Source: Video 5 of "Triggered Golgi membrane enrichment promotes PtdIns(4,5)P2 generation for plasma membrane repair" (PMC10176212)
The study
The authors puncture the large syncytial epidermal cell hyp7 of living young adult C. elegans with a microinjection needle, film fluorescent markers of membrane lipids and organelles, and test where phosphatidylinositol lipids at the wound come from.

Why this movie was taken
It is the unwounded baseline for the PtdIns4P probe; no wound is made here. The worm (Pcol-19-mKate2::P4M, zjuSi333) expresses in its epidermis the P4M domain of Legionella SidM, which binds PtdIns4P, fused to the red fluorescent protein mKate2. Red therefore reports where the probe is. Live worms were immobilised with levamisole on agarose pads. One panel, single confocal plane, about 10 min; the printed clock runs from 00:00:00 to 00:09:59 (read as h:min:s). The caption gives a 30 s interval, but the file has about 429 distinct frames, so the true interval is unsure and may be shorter. Scale bar 10 µm. The paper does not name the individual structures in these frames.

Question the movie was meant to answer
Where is the PtdIns4P probe in the unwounded epidermal cell, and how does its signal behave over about 10 min?

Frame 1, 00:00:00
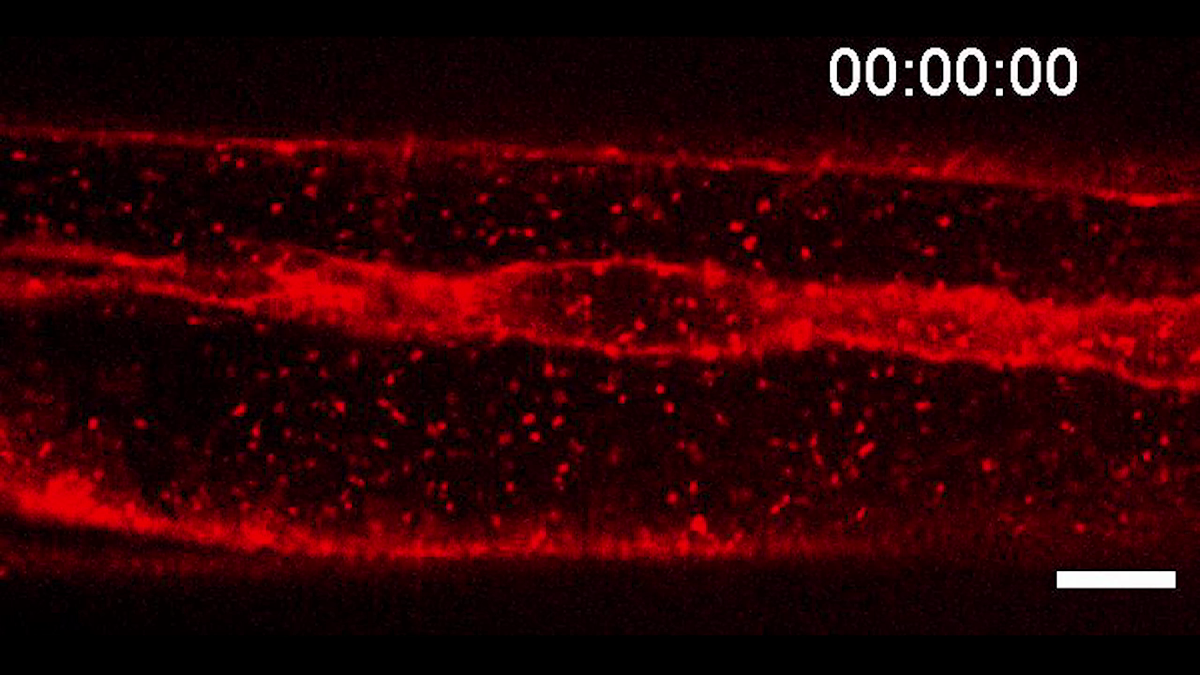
The epidermis here is an intact hyp7, a single multinucleate cell that wraps much of the worm and secretes its cuticle. Its sheet is very thin over the body-wall muscles and thicker along the ridges between them. PtdIns 4-kinases make PtdIns4P, while the phosphatase Sac1 removes it and PIP5-kinases convert it to PtdIns(4,5)P2. In other cells P4M labels Golgi, plasma membrane and late endosomes or lysosomes. The experiment asks how these pools sit and behave at rest, so that any later enrichment at a wound can be judged against them.

At time zero the probe already occupies several places. Scattered puncta, mostly under 1 µm, fill the broad, dim areas of the epidermis; they are probably dispersed Golgi mini-stacks, endosomes or lysosomes, which this single marker cannot separate. Brighter signal follows the body margins, where the plane probably cuts the epidermis and its membranes edge-on. A strong lengthwise band has bright borders that part around a dimmer, punctate stretch. It is probably a thick epidermal ridge or the seam, with the borders marking cell membranes. Thicker cytoplasm and unbound probe could also brighten these regions, so intensity alone does not measure PtdIns4P. No wound-like focus is visible, and one frame cannot show whether the puncta move.

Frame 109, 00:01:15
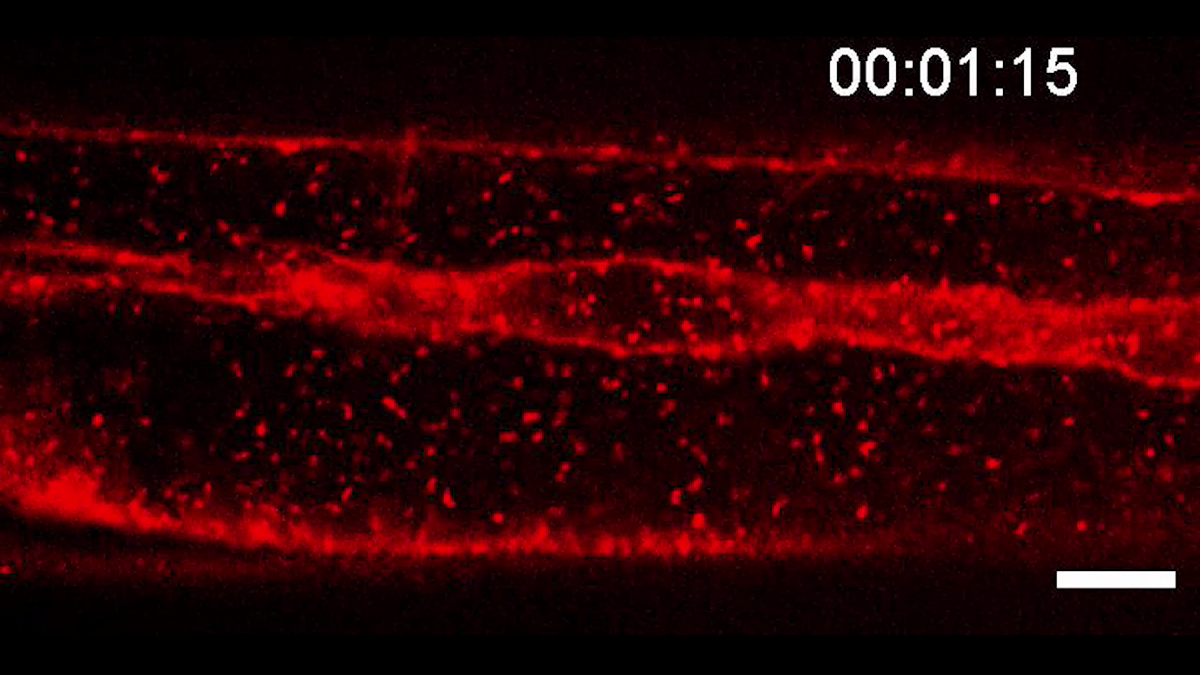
The resting hyp7 holds its PtdIns4P pools largely in place over this first 75 s. The probe still lines the body margins and the borders of the lengthwise band, and the dimmer, punctate stretch within the band keeps its shape. No new focus of enrichment forms. Such constancy fits kinases and phosphatases in balance, although a steady signal cannot reveal how fast the lipid turns over.

Many of the brighter puncta can be followed at nearly the same positions, including a neighbouring pair above the bright, thick margin, with only small shifts. These are therefore probably compartments held in place, perhaps Golgi mini-stacks or endolysosomes tethered to the cytoskeleton or confined in the thin epidermal sheet, rather than vesicles on long runs. Some fainter puncta come and go between frames; small carriers may be moving, but organelles slipping through the single focal plane would look the same.

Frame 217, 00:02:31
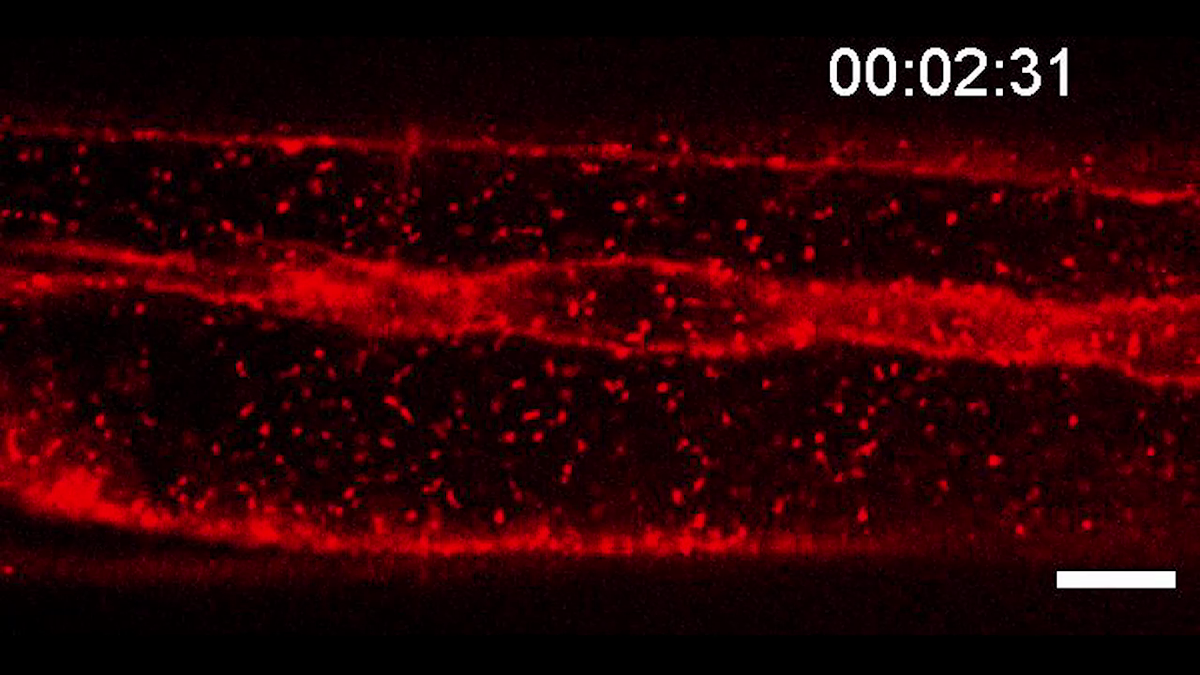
The resting hyp7 keeps the same layout at two and a half minutes. P4M continues to mark the body margins and the borders of the lengthwise band, no lasting new focus of enrichment forms, and the overall signal shows no obvious fading. The scattered puncta are no more numerous than at 00:01:15, and many bright ones hold their positions for another 75 s, which strengthens the view that they are anchored or confined organelles that keep their PtdIns4P.

The clearest change is local, in the cytoplasm beside the thick margin where the epidermis is brightest. An elongated compartment and a spot below it, already present as neighbours at the start of the interval, look joined as a single hook by about 00:02:20 and remain so at 00:02:31, while the oblique rod next to them stays put. The two could be touching, connected by a tubule, or parts of one curved cisterna coming into the focal plane. Because the margin itself does not brighten, this is better read as rearrangement or refocusing than as new lipid synthesis.

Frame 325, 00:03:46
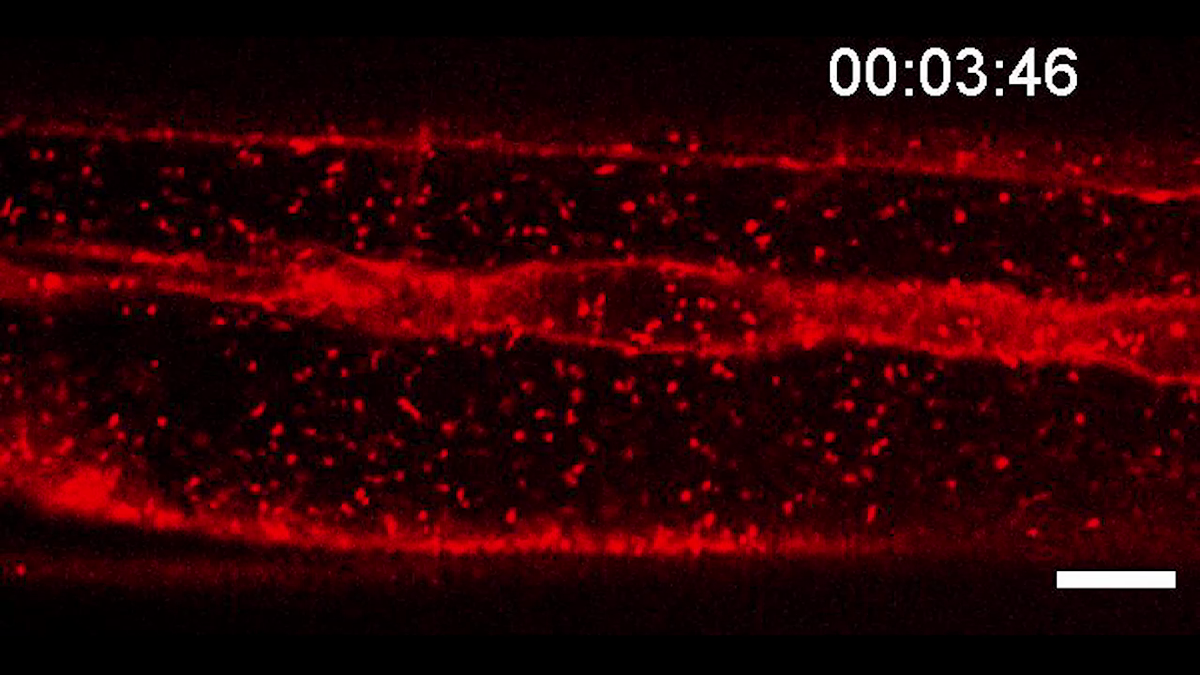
The epidermis is shortened slightly along the body between about 00:02:30 and 00:02:55, and its PtdIns4P compartments ride along with it. Puncta, band borders and upper margin all slide the same way, but by about 1.2 µm at the end with the brightest thick margin and only about 0.6 µm at the far end, after which they stay almost still to 00:03:46. A gradient of movement in which neighbours keep their order is what a small body movement would give, perhaps slow muscle shortening under levamisole, rather than transport of organelles. It again favours compartments anchored or confined within the epidermis.

The layout survives with no new focus of enrichment, although puncta become somewhat more numerous in the narrower dim area on the far side of the band. From about 00:02:56 a second punctum sits beside a steady one just below the band, and both persist to 00:03:46; it may have moved in or entered the focal plane. Near the thick margin, the hook-shaped compartment straightens into a rod from about 00:02:40 and is still distinct at 00:03:46. Its reshaping starts as the tissue moves, so tilting in the plane is a likely cause, though true bending is possible.

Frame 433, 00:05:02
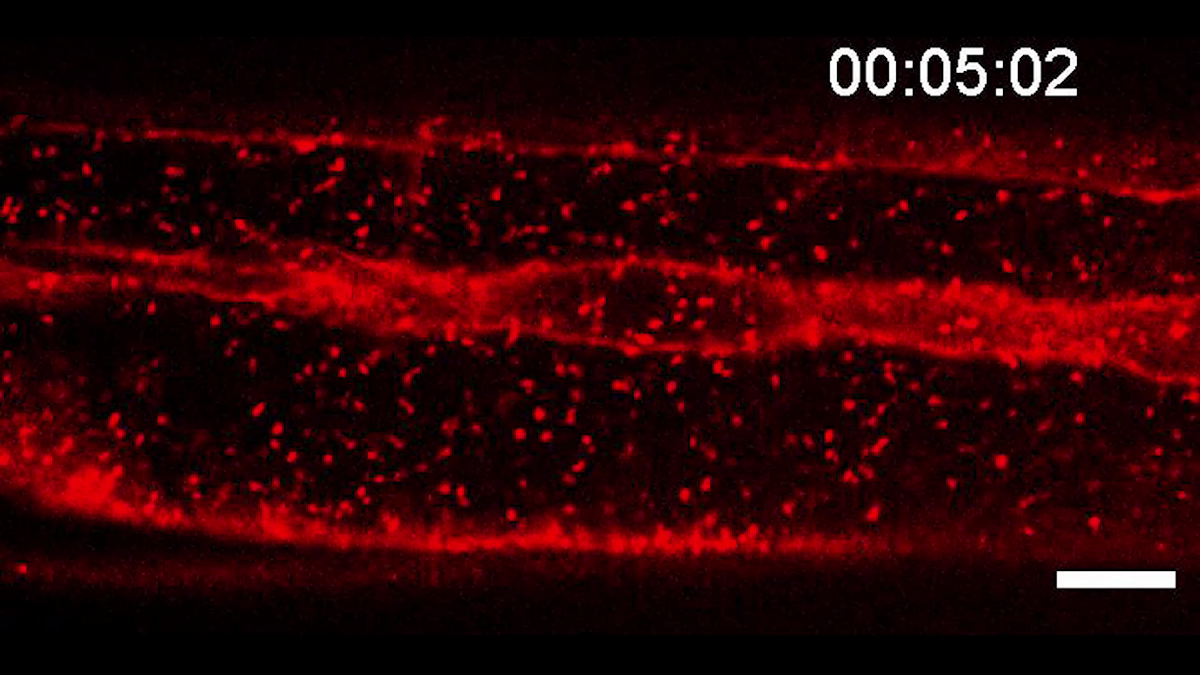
The resting hyp7 keeps its large-scale layout at five minutes, but its punctate pool is slowly becoming more conspicuous. P4M still marks the margins, band borders and scattered puncta, with no growing focus of enrichment and no obvious overall loss of signal. Distinct puncta in the wide dim area have risen by roughly 8% since 00:03:46, while the thick margin keeps creeping inward, now nearly 1 µm from its starting position although the puncta themselves have shifted far less sideways. An edge that slides past nearly stationary organelles suggests the focal plane is slowly tilting or moving through the curved epidermis, so new puncta need not mean new PtdIns4P.

Individual compartments also change. Midway between the band and the thick margin, a rod-shaped one about 2.7 µm long bends slightly by 00:03:59, then shortens from about 00:04:37 to a small, fainter spot at 00:05:02, while several neighbours stay bright. It may have retracted, divided or lost PtdIns4P, although tilting out of the single plane would look the same. On the band's upper border, a short, fine strand becomes clearer by 00:05:02, reaching toward a nearby punctum; it could be a membrane fold or tubule, or the border coming into focus.

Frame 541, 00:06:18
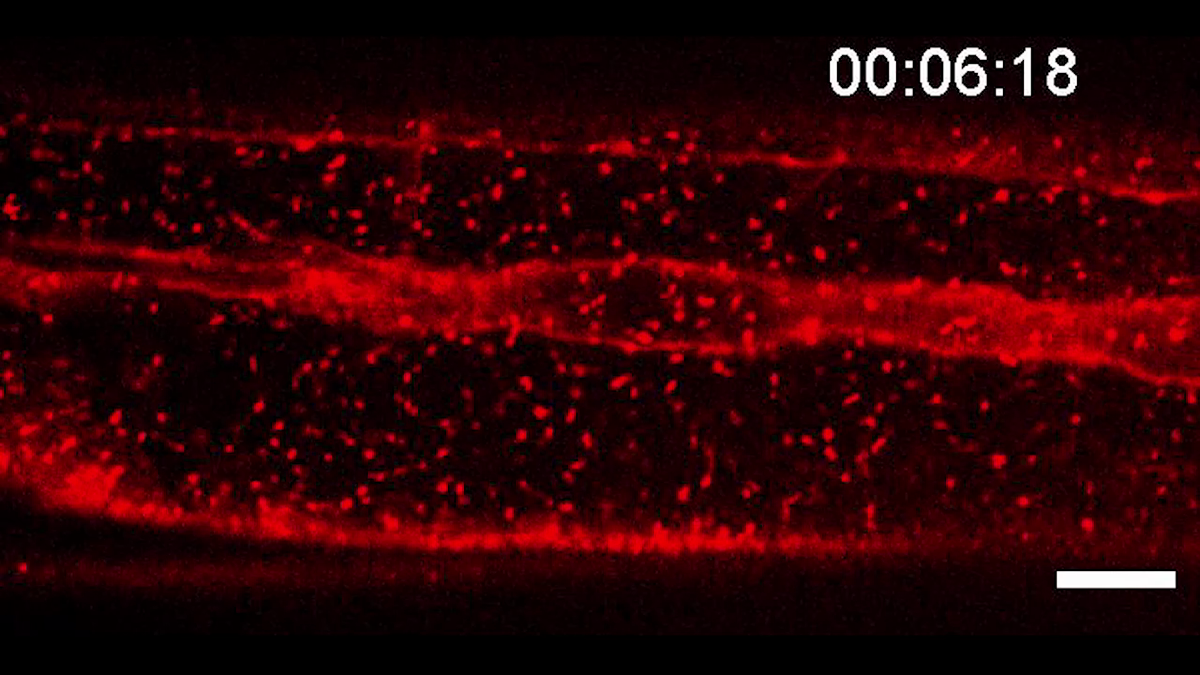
The resting hyp7 keeps its margins, band and puncta in the same arrangement past six minutes, with no spreading focus of enrichment. Distinct puncta in the wide dim area rise by about another 10% over this interval as the thick margin continues to edge inward, which again fits a slow change of focal plane but could include real gain of PtdIns4P.

The rod-shaped compartment midway between the band and the thick margin, which had faded at about 00:05:02 to 00:05:10, regains its brightness by 00:05:52 and measures about 2.5 µm at 00:06:18. Its return at the same place makes tilting out of the plane, or a passing loss of probe, likelier than division or retraction.

In the bright part of the band, several closely spaced puncta look increasingly joined, forming an elongated, curved structure by 00:06:05 that persists at 00:06:18. They may be clustering, tethering or extending a tubule, but a flat compartment tilting into the plane would look similar, and fusion cannot be shown here. A short strand stands against the lower body margin from about 00:05:52, like a tubule or fold brought into focus. The strand on the band's upper border persists, making it more likely to be a real membrane feature than flicker.

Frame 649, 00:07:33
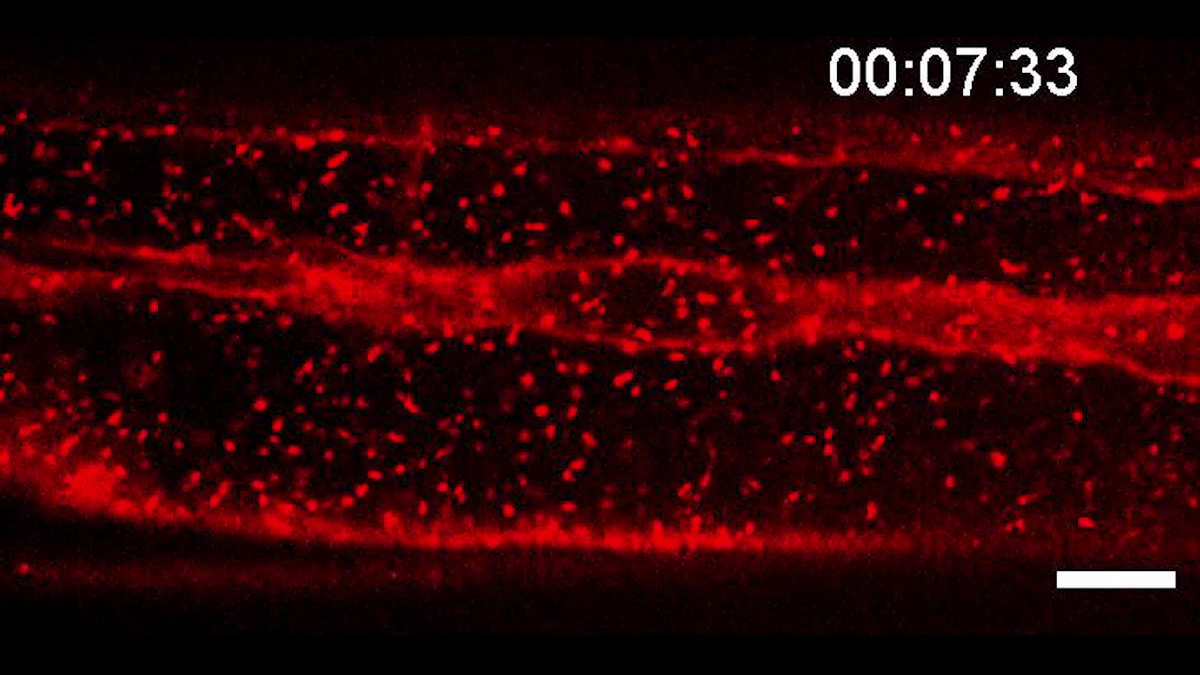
The resting hyp7 keeps the same layout at seven and a half minutes, while the balance of signal in the focal plane goes on shifting. Distinct puncta in the wide dim area are up by about another 10% since 00:06:18, and the bright interior of the band has lost roughly a fifth of its starting intensity. Probe moving from diffuse cytoplasm and border membranes to organelles would do this, but so would a plane drifting out of the thick band and into the puncta, with some bleaching. No wound-like focus appears, and many compartments keep their positions, including an angular one just above the bright part of the band, which again fits tethered or confined organelles.

The elongated, curved structure inside that part of the band does not last. It shortens by 00:06:43 and is a small bar from 00:06:55, still with separate spots beneath it at 00:07:33. This reversal weakens the idea of lasting joining; a compartment flexing or tilting, or neighbouring organelles briefly touching, is more likely. The strand on the band's upper border also becomes fainter and more broken by 00:07:33, and may be retracting or leaving the focal plane.

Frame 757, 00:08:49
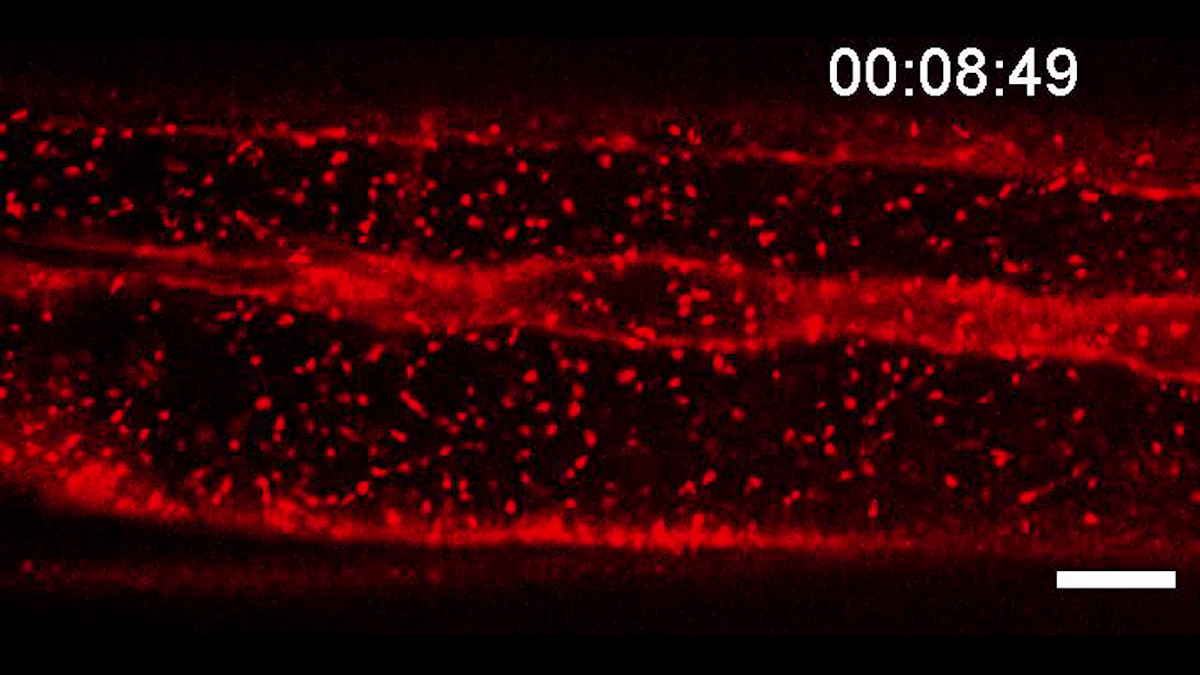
The resting hyp7 still keeps its PtdIns4P pools in the same layout close to nine minutes, with no growing focus. The margins, band borders and puncta remain, and distinct puncta in the wide dim area are a few per cent more numerous than at 00:07:33. The thick margin has now crept inward by well over 1 µm since the start, so slow tilting of the plane remains a good explanation for the richer punctate pattern. Just above that margin, several puncta form a curved row that keeps its order and spacing throughout. This fits organelles held in place, perhaps along a shared cytoskeletal track or membrane fold, although neither is labelled here.

The rod-shaped compartment midway between the band and the thick margin stays bright and about 2.5 µm long throughout, so it is a durable structure. Farther along the body, a fine strand becomes clearer near the lower margin from about 00:08:24, spanning a few micrometres, while the strand on the band's upper border remains faint. Tubules or folds thus seem to come into view locally without redistributing the lipid into any one site.

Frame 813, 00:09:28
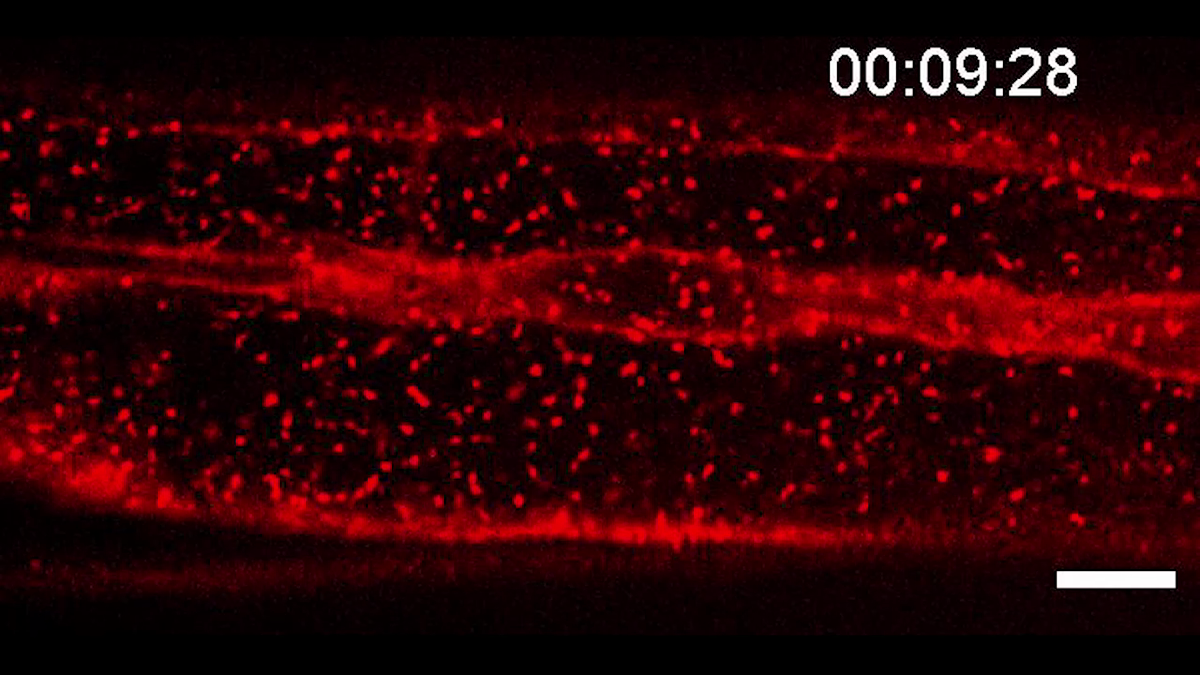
The worm's body begins a brief contraction at about 00:09:24, and the epidermis is squeezed with it. By 00:09:28 puncta toward the end with the bright thick margin have moved up to about 0.7 µm, and those toward the far end about 0.85 µm in the opposite direction, so the two halves converge; in the middle of the field the tissue also shifts sideways by about half a micrometre. The shortening is larger in the wide dim area than on the other side of the band, as in a slight bend. It is graded along the body and builds over several frames, so residual muscle activity despite levamisole is the likely cause, and the organelles are carried passively with neighbours in order.

Before that, from 00:08:49, little changes: P4M marks the same margins, band borders and puncta, with no wound-like focus, and the rod midway between band and margin stays near 3 µm long. The fine strand near the lower margin shortens gradually by 00:09:11 and is no longer distinct at 00:09:28. Its final loss during the movement favours a fold or tubule leaving the focal plane, although the earlier shortening could be retraction.

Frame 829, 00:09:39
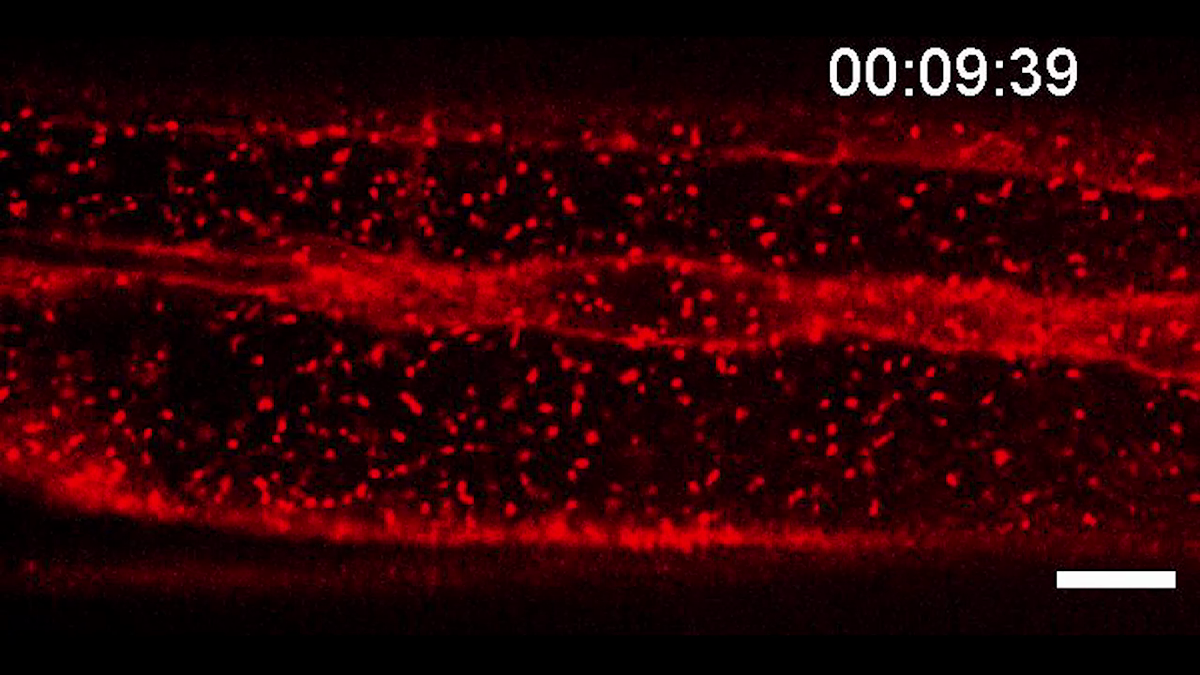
The contraction of the body peaks at about 00:09:31 and then reverses, so the epidermis springs back. Puncta in the two halves of the field, which had converged by a combined 1.6 to 1.7 µm, move apart again, most of the way by 00:09:35, and by 00:09:39 they lie within about 0.3 µm of where they were before it began. Shortening and recovery within about 15 s fit a muscle twitch, and the return of the organelles to their neighbours shows that they are coupled to, or confined within, an elastic tissue rather than drifting freely in the cytoplasm. No wound-like focus follows, so this small strain does not visibly provoke PtdIns4P enrichment.

At the band's lower border, a short rod lying just outside it, already present at 00:09:28, reaches the border by 00:09:36 and looks joined to a bright punctum inside it at 00:09:39. It may be an organelle touching the membrane or a tubule extending, but because the change coincides with the recoil, a slight tilt of a structure already there is at least as likely.

